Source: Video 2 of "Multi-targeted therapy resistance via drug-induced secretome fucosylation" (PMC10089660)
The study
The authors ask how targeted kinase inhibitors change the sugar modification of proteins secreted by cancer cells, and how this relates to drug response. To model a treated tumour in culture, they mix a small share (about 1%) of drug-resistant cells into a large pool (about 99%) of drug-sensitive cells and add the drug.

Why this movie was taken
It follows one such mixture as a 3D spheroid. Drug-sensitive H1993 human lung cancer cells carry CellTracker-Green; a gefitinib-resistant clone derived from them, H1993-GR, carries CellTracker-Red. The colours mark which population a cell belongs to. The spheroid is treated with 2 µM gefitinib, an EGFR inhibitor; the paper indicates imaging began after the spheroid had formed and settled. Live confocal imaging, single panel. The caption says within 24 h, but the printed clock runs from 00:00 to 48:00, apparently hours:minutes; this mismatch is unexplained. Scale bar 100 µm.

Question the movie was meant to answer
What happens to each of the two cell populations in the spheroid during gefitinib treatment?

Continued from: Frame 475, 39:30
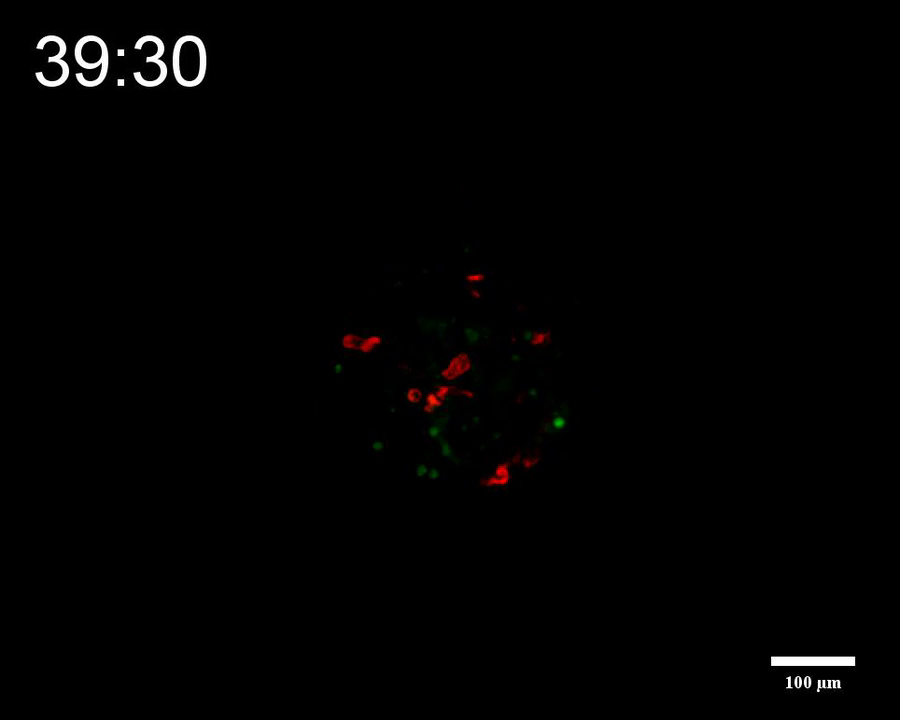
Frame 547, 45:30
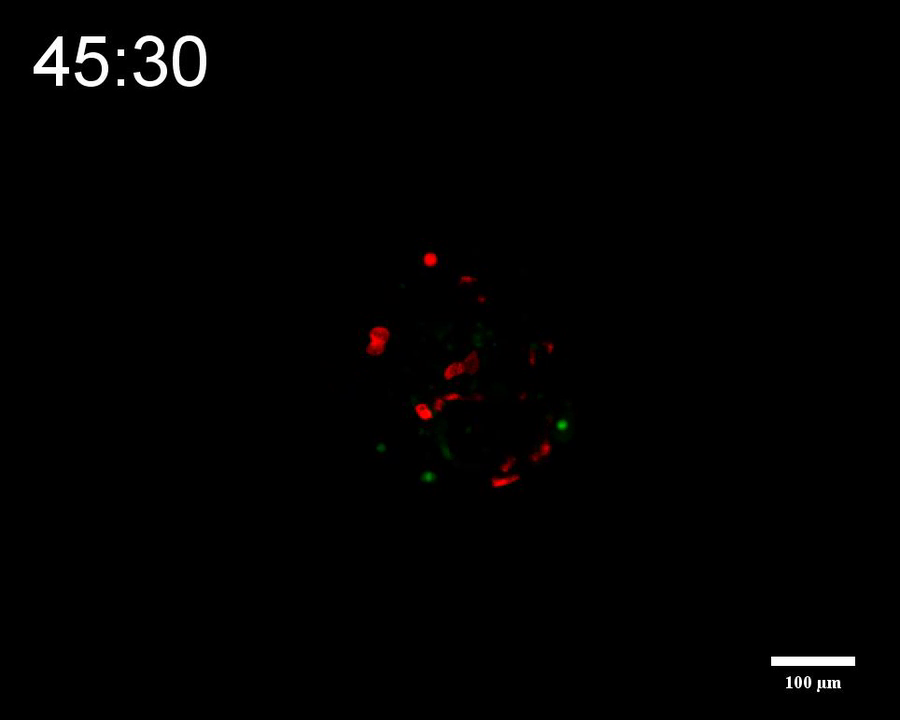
The sensitive population is reaching a sparse end state, while resistant cells persist by staying adhesive and mobile. The core and its curved band fade further, and an outlying sensitive cell dims away, consistent with continuing death or dye loss; the flank sensitive cell stays bright. Two small sensitive bodies at the lower rim become one within the last hour, probably by overlapping.

The outer resistant pair draws together, then swings upright after 43:30 with its lobes still joined, as an adherent pair might. The inner broad body gradually narrows at a waist and again resolves into two touching bodies, making a single reshaping cell less likely. The ring-shaped cell moves about 20 µm against its neighbour, and they condense into one compact bright body, through tight adhesion, overlap or engulfment; the neighbour's thin process stays drawn out beside it as a beaded strand. The ragged upper-flank cell splits into dim pieces, so damage is again possible.

A round resistant cell appears at the upper rim between 41:30 and 42:30 with no visible parent. It probably entered the optical section and is not evidence of clonal growth.

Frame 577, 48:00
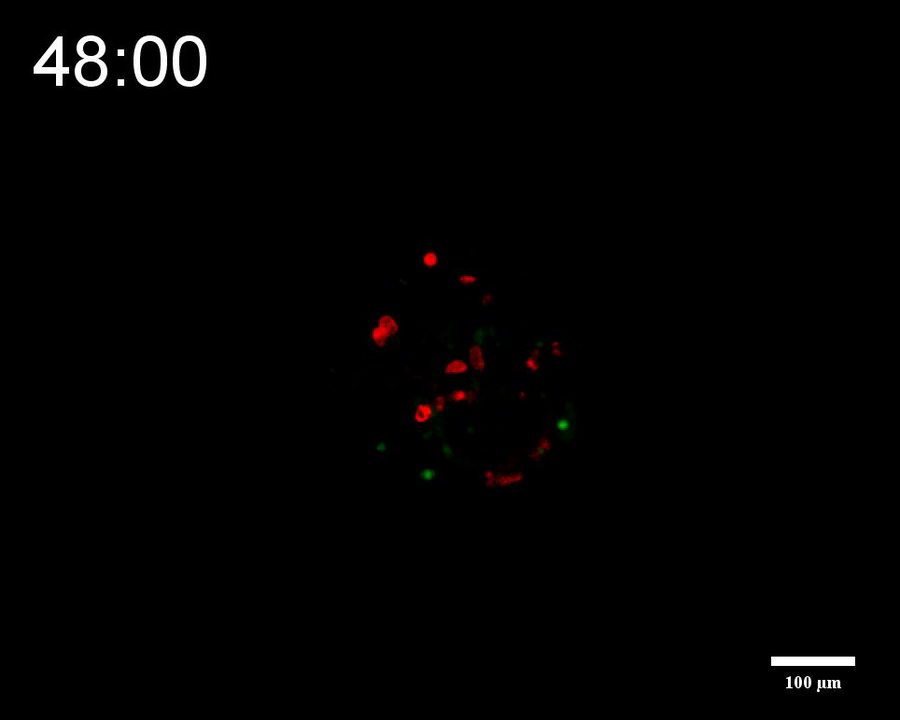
By the end, the spheroid has shifted toward its resistant cells mainly because sensitive cells lose label, with little sign that the clone expands. The sensitive core is down to a few dim patches and its curved band breaks into faint spots, consistent with death or dye loss, while the flank sensitive cell stays bright. The lower-rim sensitive body briefly resolves into two at 46:30, then one again, supporting overlap. Without an untreated spheroid, gefitinib's role remains probable.

The inner resistant pair draws apart, opening a gap by 48:00, so two separate cells are now well supported, though not their sisterhood. The outer pair tilts but stays joined. The compact bright resistant body regains a dark centre, probably a nucleus or vacuole, which gives no support for an engulfed labelled neighbour. At the lower rim, two resistant cells meet in a V by 47:00, then dim and turn granular, through overlap, focal shift or damage; retained dye alone does not prove viability.

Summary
The spheroid is an adhesive mixture in which sensitive H1993 cells form the bulk and a few resistant H1993-GR cells sit within it and at its rim. Gefitinib blocks EGFR, which feeds growth and survival signalling; the resistant clone should withstand this, though the movie does not report signalling. From the first images, with no lag, the sensitive core loses label smoothly: about a quarter by 02:30, half by 07:00, three quarters by 15:30, 90% by 27:30 and 98% by 48:00. Its structure holds at first, then thins to strands by 27:30 and small round bodies by 33:30. On top of this, single sensitive cells dim abruptly or break up from 08:30, which looks more like death. An immediate, smooth fade is not the delayed onset expected of apoptosis alone, so dye loss probably contributes from the start. Resistant cells persist throughout, stretching, touching and separating. The outer one rounds at 29:30 and is two-lobed by 30:00, a possible division, but it was already two-lobed at 24:00. Others appear or vanish abruptly, probably by crossing the optical section.

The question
The movie answers partly. The sensitive population loses nearly all its label (compare 00:00, 07:00, 15:30, 33:30 and 48:00), while total CellTracker-Red hardly changes, so the labelled balance shifts strongly toward resistance. Clear expansion of the clone is not shown: about ten resistant cells or groups are visible at the start and a similar or slightly larger number at the end, with no unambiguous division. Sensitive-cell death is probable for some cells but unproven without a death marker. Bleaching alone does not explain the loss, because a few rounded sensitive cells keep roughly half or more of their label to the end. Dye export or leakage may: in the study's companion PC9 spheroid under erlotinib, the sensitive label fades on a similar course while many cells keep discrete round outlines at 24 h. In the study's formation movie of this same mixture, the caption of which mentions no drug, the mass shows no comparable fade up to 24 h, but its imaging interval and contrast differ. Without a matched untreated spheroid or an all-sensitive one, the movie cannot isolate gefitinib's effect or show that secreted factors help resistant cells.

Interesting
1. The spheroid's footprint largely outlasts its sensitive label: resistant cells at the top and lower rim remain about 240 µm apart at 48:00. Unlabelled living cells, corpses or matrix may hold them in place. I am fairly sure of the spacing, unsure of the cause; transmitted light, nuclear and viability dyes and matrix staining would distinguish these.

2. A sensitive cell on the flank keeps over 60% of its 03:00 label to 48:00, and a dimmer isolated one near the lower rim nearly half, as the core fades almost completely. They could be drug-tolerant survivors, or rounded, inactive cells that no longer export dye. Confidence is low, from two cells; caspase and membrane-integrity reporters, a dye-export inhibitor, then drug washout and regrowth, would test it.

3. The outer resistant cell, with its later paired lobes, shifts roughly 75 µm inward and upward along the flank. It might be attracted by dying neighbours, pulled by adhesion, or carried as the aggregate compacts. The movement is clear, guidance speculative; 3D tracking with and without drug, conditioned medium and adhesion blockade could separate these.

